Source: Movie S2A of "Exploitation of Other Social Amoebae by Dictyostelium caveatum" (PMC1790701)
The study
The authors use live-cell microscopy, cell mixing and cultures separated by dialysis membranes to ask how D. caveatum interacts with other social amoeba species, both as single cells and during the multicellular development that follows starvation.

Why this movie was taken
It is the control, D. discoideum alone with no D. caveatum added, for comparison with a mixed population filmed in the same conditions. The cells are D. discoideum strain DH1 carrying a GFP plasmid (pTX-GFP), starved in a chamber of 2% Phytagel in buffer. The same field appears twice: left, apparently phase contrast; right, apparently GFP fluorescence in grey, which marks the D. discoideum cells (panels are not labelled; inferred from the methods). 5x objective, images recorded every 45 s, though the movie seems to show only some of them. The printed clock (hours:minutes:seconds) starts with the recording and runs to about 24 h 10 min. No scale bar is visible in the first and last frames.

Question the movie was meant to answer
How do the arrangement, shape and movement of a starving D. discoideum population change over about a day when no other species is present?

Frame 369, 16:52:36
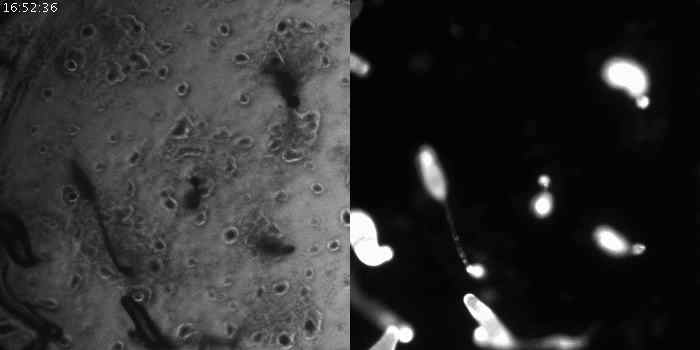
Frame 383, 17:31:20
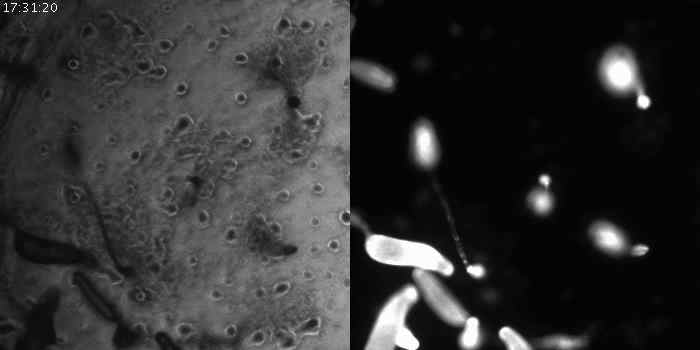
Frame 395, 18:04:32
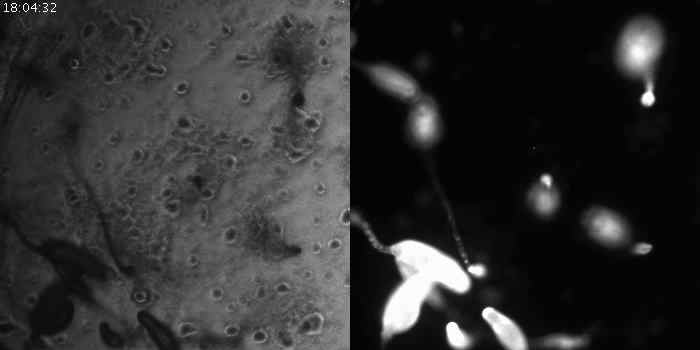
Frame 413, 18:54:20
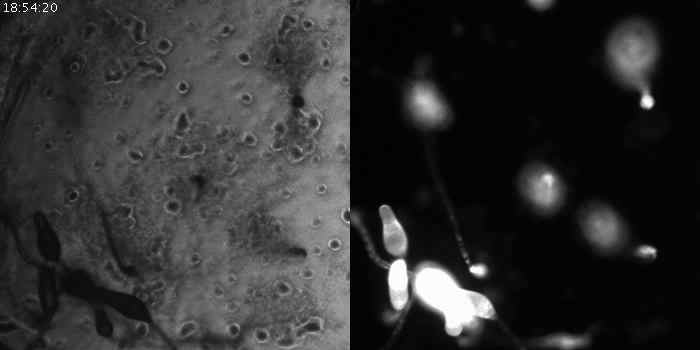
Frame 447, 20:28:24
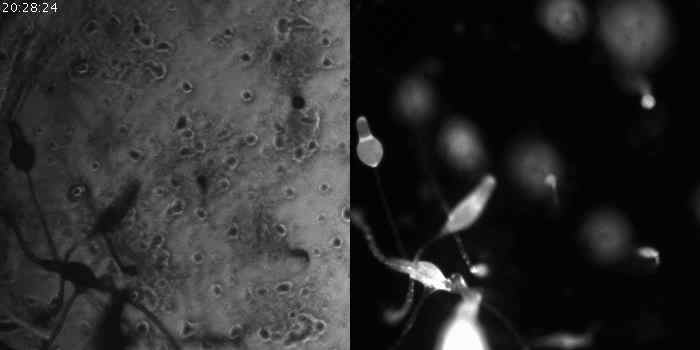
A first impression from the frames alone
A D. discoideum cell mass seems to travel along the surface while laying down a beaded stalk. Seen: the left-margin body advances tip first. From about 17:30 a regularly beaded, GFP-poor thread lengthens behind it and looks like the upright first fruiting body's stalk. The body stays sharp in both views and so lies near the substrate, while the standing heads blur. Established: D. discoideum slugs normally migrate without a stalk and leave only slime sheath; stalked migration belongs to species such as D. mucoroides and D. purpureum. Inference: this may be culmination that started while the body lay prone, pushing the mass sideways. A toppled fruiting body or a beaded sheath with shed cells would look similar.

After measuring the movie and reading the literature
Amoeba fruiting body grows sideways, trailing its stalk
In this control film one D. discoideum cell mass moves sideways with a lengthening stalk-like thread behind it; the thread later swings freely, so it does not lie fixed on the floor, and the likeliest reading is an ordinary fruiting body built sideways rather than a slug that lays stalk as it crawls.

First, what could not be tested and what came out against the finding. No stain or marker shows that the thread is a cellular stalk, no side view gives its height, and its origin is outside the field. The finding's words 'along the surface' fail: the middle of the thread swings about 12-15 px and returns by about frame 420, in GFP and phase contrast alike, while its left end hardly moves and the floor shifts 1-3 px one way. All of this rests on one body.

When D. discoideum culminates, the stalk lengthens and carries the rest of the mass away from the foot, usually upward. Its slugs normally migrate without stalk, unlike those of D. mucoroides and D. purpureum (PMC4406040).

The body and thread are real. The body enters at the left edge near frame 360, bends and heads right. Once its rear clears the edge, a dim beaded thread joins it to the margin. The path grows from 15 to 58 px over frames 378-398, but unevenly: 13 ± 5 px/h up to frame 387, then 51 ± 2 px/h. The late rate is that of the one standing fruiting body measured (51.0 ± 0.8 px/h in projection) and well below the one large slug (about 137 px/h). The thread's end is the body's rear, so their agreement is no separate test. The tip first advanced at 140 ± 17 px/h, which is slug-like, and a sideways culminant in S3A moves at only about 20 px/h. Rate therefore favours culmination but does not prove it.

A thread that bends and returns as one piece fits a stalk held at its ends. The swing falls when the body fuses with other masses; that they pulled it is a guess.

A toppled fruiting body was a strong rival. What looks like one in S3A comes into focus with its whole stalk in one frame step and collapses. Here the thread lengthens over about 55 min, though a body tilted before entering is not excluded.

S3A, the only testable other movie, has one mass culminating mostly sideways. The mixed movies do not test it.

The paper uses this film for rotation and tip formation; its figure ends at 14:00. The nearest paper opened reports DIF-1-less mutants starting culmination along the agar (PMC2726288). What is left is one similar body here and one in S3A, in strains not described as such mutants. I read it as ordinary culmination pointing sideways, about 75% likely, cause untested.

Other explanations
1. Stalk made during true slug migration, as in D. mucoroides or D. purpureum: about 8%. For: tip leads, stalk trails, early tip speed is slug-like. Against: late rate is near that of a standing stalk; the one large slug in the field shows no such thread; the mass soon fuses with others that fruit. Shape alone cannot separate this from sideways culmination.
2. Toppled or tilted fruiting body: about 7%. What looks like toppling in S3A (frames 200-208) brings a head and complete stalk into focus in one frame step, then the head collapses. Here the thread lengthens over about 55 min. A partly built body that tilted before it entered is not excluded.
3. Slime sheath with shed cells: about 5%. Against: it swings as one piece, bends and returns. No stain.
4. Thread of another fruiting body: about 5%. A slug in S3A meets a stalk. Against: here the thread ends at the body's rear and none was seen ahead of it.

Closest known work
Nearest, opened: PMC2726288. D. discoideum mutants without DIF-1 often start culmination along the agar and turn up only after laying some stalk; linked to missing basal-disc precursors. Same: species, and stalk laid sideways behind the mass. Differs: Ax2 mutant on agar; here GFP-DH1 with no known DIF-1 defect, in a Phytagel chamber, thread free of the floor. Left as new: only that sideways culmination shows in one body here and one in S3A, in strains not described as DIF-1 mutants.
PMC4406040 (opened): D. mucoroides and D. purpureum, unlike D. discoideum, form stalk during migration; the contrast the first reader used.
PMC2890595 (opened): stalk-tube initiation at culmination; no sideways stalk in the passages read.
PMC3107940 (opened): DimB and basal disc; searched words gave no sideways culmination.

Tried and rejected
Matching growth to rear retreat as independent proof: dropped, since the thread's end is the rear. One culmination rate for the whole interval: dropped after a check showed 13 ± 5 then 51 ± 2 px/h. Rate as a general signature of culmination: dropped, since the S3A case moves at about 20 px/h. Drift as the cause of the swing: rejected, since the floor shift is small and one way, while the thread returns in both channels. Path lengths after frame 399 and the automatic tip after frame 380 were discarded. Undecided: whether the body is the large slug that left near frame 350, and whether the wide left end of the thread is at another height or just broad.

